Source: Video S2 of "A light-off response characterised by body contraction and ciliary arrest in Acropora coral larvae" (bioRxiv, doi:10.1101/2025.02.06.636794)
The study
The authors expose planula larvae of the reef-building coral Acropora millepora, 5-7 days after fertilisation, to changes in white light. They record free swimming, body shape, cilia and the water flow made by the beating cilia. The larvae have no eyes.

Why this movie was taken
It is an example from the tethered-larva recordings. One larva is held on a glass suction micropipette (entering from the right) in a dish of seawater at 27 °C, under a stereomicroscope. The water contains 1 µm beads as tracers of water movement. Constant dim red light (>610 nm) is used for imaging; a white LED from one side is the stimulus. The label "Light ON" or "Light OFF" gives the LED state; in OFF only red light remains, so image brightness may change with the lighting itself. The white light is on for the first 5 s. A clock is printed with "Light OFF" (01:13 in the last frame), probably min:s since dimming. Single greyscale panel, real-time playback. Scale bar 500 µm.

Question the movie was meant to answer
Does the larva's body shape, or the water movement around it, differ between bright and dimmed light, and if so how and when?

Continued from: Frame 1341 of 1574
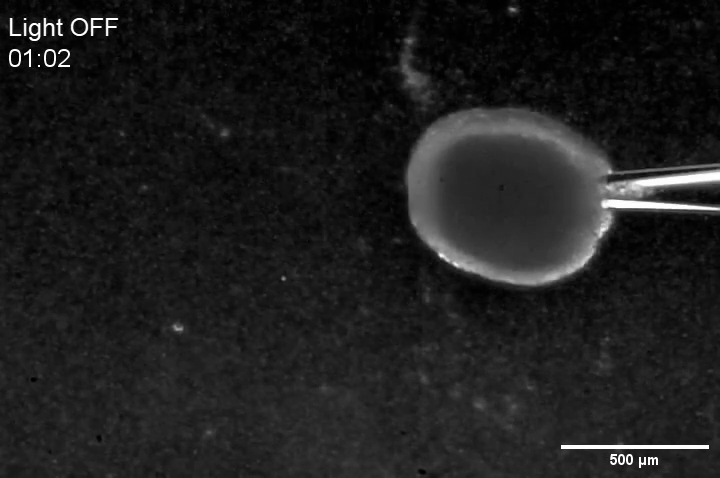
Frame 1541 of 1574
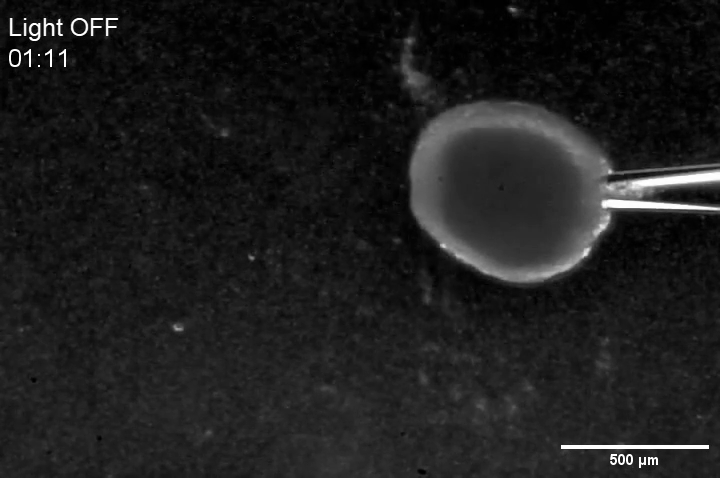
The planula lengthens slightly again, although it stays strongly contracted more than 70 s after dimming. Its free end retracts another 25 µm or so over about 5 s, pauses, then moves back outward by 15-20 µm over the last 3 s, a little more than the brief extension near 49 s. Contractile tone probably eases slightly, letting the stretched epithelium and displaced core recoil, but tilt could mimic so small a reversal. This is not recovery: the larva is still about half its lit length, and its inner flank has bulged roughly 25 µm outward, mostly while it shortened. Tone therefore fluctuates around a held, rounded shape.

The bright points on the flattened ectoderm fade near the shortest state and partly return as the free end extends, so my suggestion that they mark contraction-induced crowding looks less likely; slight rotation could explain them.

The water stays nearly still for most of this interval, with the general drift fading to about 10-15 µm/s and the tracer slowing with it. From about 70 s, however, beads beside the inner flank begin to move toward the larva at 25-40 µm/s. A few cilia there may be starting to beat again as the body lengthens.

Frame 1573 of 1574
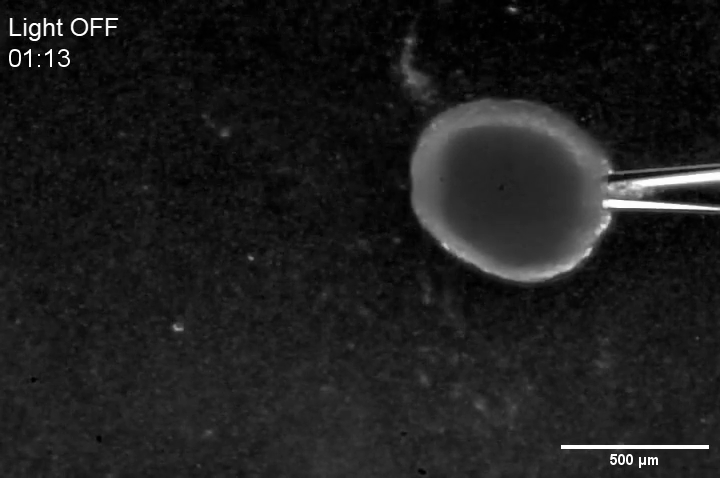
The planula holds its contracted, rounded form to the end of the recording, about 73 s after dimming. Over 1.6 s its length stays at about 0.7 mm and the flanks shift by no more than about 5 µm. The slight outward movement of the free end noted before does not continue, so it was probably a small fluctuation in contractile tone or tilt and not the start of recovery.

Without restored light, the movie cannot show whether the shape change reverses. The larva, now about half its lit length, has shortened over tens of seconds and stayed short. This suggests that a slow contractile programme, probably triggered by the loss of light, is being sustained. One larva without a constant-light control cannot prove that cause.

The water does not stay quite as still as the body. The tracer off the free end has almost stopped, but beads at the shoulder between the inner flank and the free end now sweep past it at up to about 100 µm/s, far above the 10-20 µm/s in the rest of the field. The body moves too little to drive this, so a patch of cilia has probably resumed beating. The recording ends before it shows whether this spreads.

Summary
The planula couples dispersed light sensing, with no eyes, to two effectors: surface cilia that drive water and contractile epithelial cells that reshape the body around an incompressible core. Under white light (5 s) it stayed elongated, about 1.4 by 0.4 mm, in a steady current. Neither shape nor current changed clearly for about 2.6 s after dimming. The free end then swung toward one flank at up to roughly 200 µm/s (2.6-4 s), and shortening joined the bend.

Contraction went on in bursts and pauses, with a large, nearly axial shortening around 12-17 s. The body was about 40% shorter by 23 s and about half its lit length by 41 s. It widened to about 0.6 mm, so its core was probably displaced sideways and not lost. From about 50 s it held this rounded form, with small fluctuations but no recovery by 73 s.

The cilia kept driving water while the body contracted, then the current faded over tens of seconds and had largely stopped by 42-50 s. The signalling is not visible. Opsin-bearing cells are scattered through the planula ectoderm of a related coral, mostly aborally, with processes reaching the nerve region (PMC3515558), so an opsin and nerve-net route is plausible but inferred.

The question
Both differ. Body shape: elongated in bright light (frames 1-101), unchanged just after dimming (105), bending by 173-185, shortening through 301-741 and rounded from 941 to 1573.

Water movement: in bright light, beads streamed away beside the inner flank and beyond the free end at 70-90 µm/s (1-101), and this continued for about 3 s of dimming. As the body bent, the flow beyond the free end turned into inflow of 100-350 µm/s (185-349), with one particle passing at about 1 mm/s (209-229). Outflow beside the outer flank fell from about 180 µm/s at 5-7 s to 50 by 14 s. Inflow fell to about 75 µm/s by 35 s and ended near 42 s (941); a remnant beside the inner flank faded by 55-60 s. Only a uniform drift of 10-20 µm/s then remained (1341), until a local current near the free end restarted in the last 3 s (1541-1573). Ciliary arrest is the likely cause, but no cilium is resolved. One larva, 5 s of baseline and no constant-light control or restored light make dimming the likely trigger, not a proven one.

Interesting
1. Contraction leads and ciliary arrest follows: the body bends by 3 s, but the current does not end until about 42 s. The two effectors may receive separate or differently delayed signals. I am sure of the order and unsure of the mechanism. High-speed imaging of cilia and body in the same larva, with nerve or gap-junction blockers, would test it.

2. Contraction is stepwise, and bending often precedes axial shortening. Separately recruited contractile cells, driven by repeated activation, could explain this. I am fairly sure of the steps, but not of the cause. Calcium imaging would test it.

3. The larva holds its contraction for over half a minute after the current dies, yet a patch of flow restarts while it is still round. Larvae of a related *Acropora* resume swimming after a similar pause (PMC7572417), so this may be the first sign of recovery in the cilia, ahead of the body. My confidence is moderate to low, because it lasts only 3 s. Longer darkness and restored light would test it.

4. The pale ectodermal rim thickens on the inner flank, from about 70 to 90 µm, but not measurably on the brighter outer flank. Outer area should fall by roughly a quarter at constant volume, so ectodermal cells may become taller. My confidence is moderate to low, because lighting and tilt affect the rim. Confocal imaging of membrane-labelled larvae would test it.

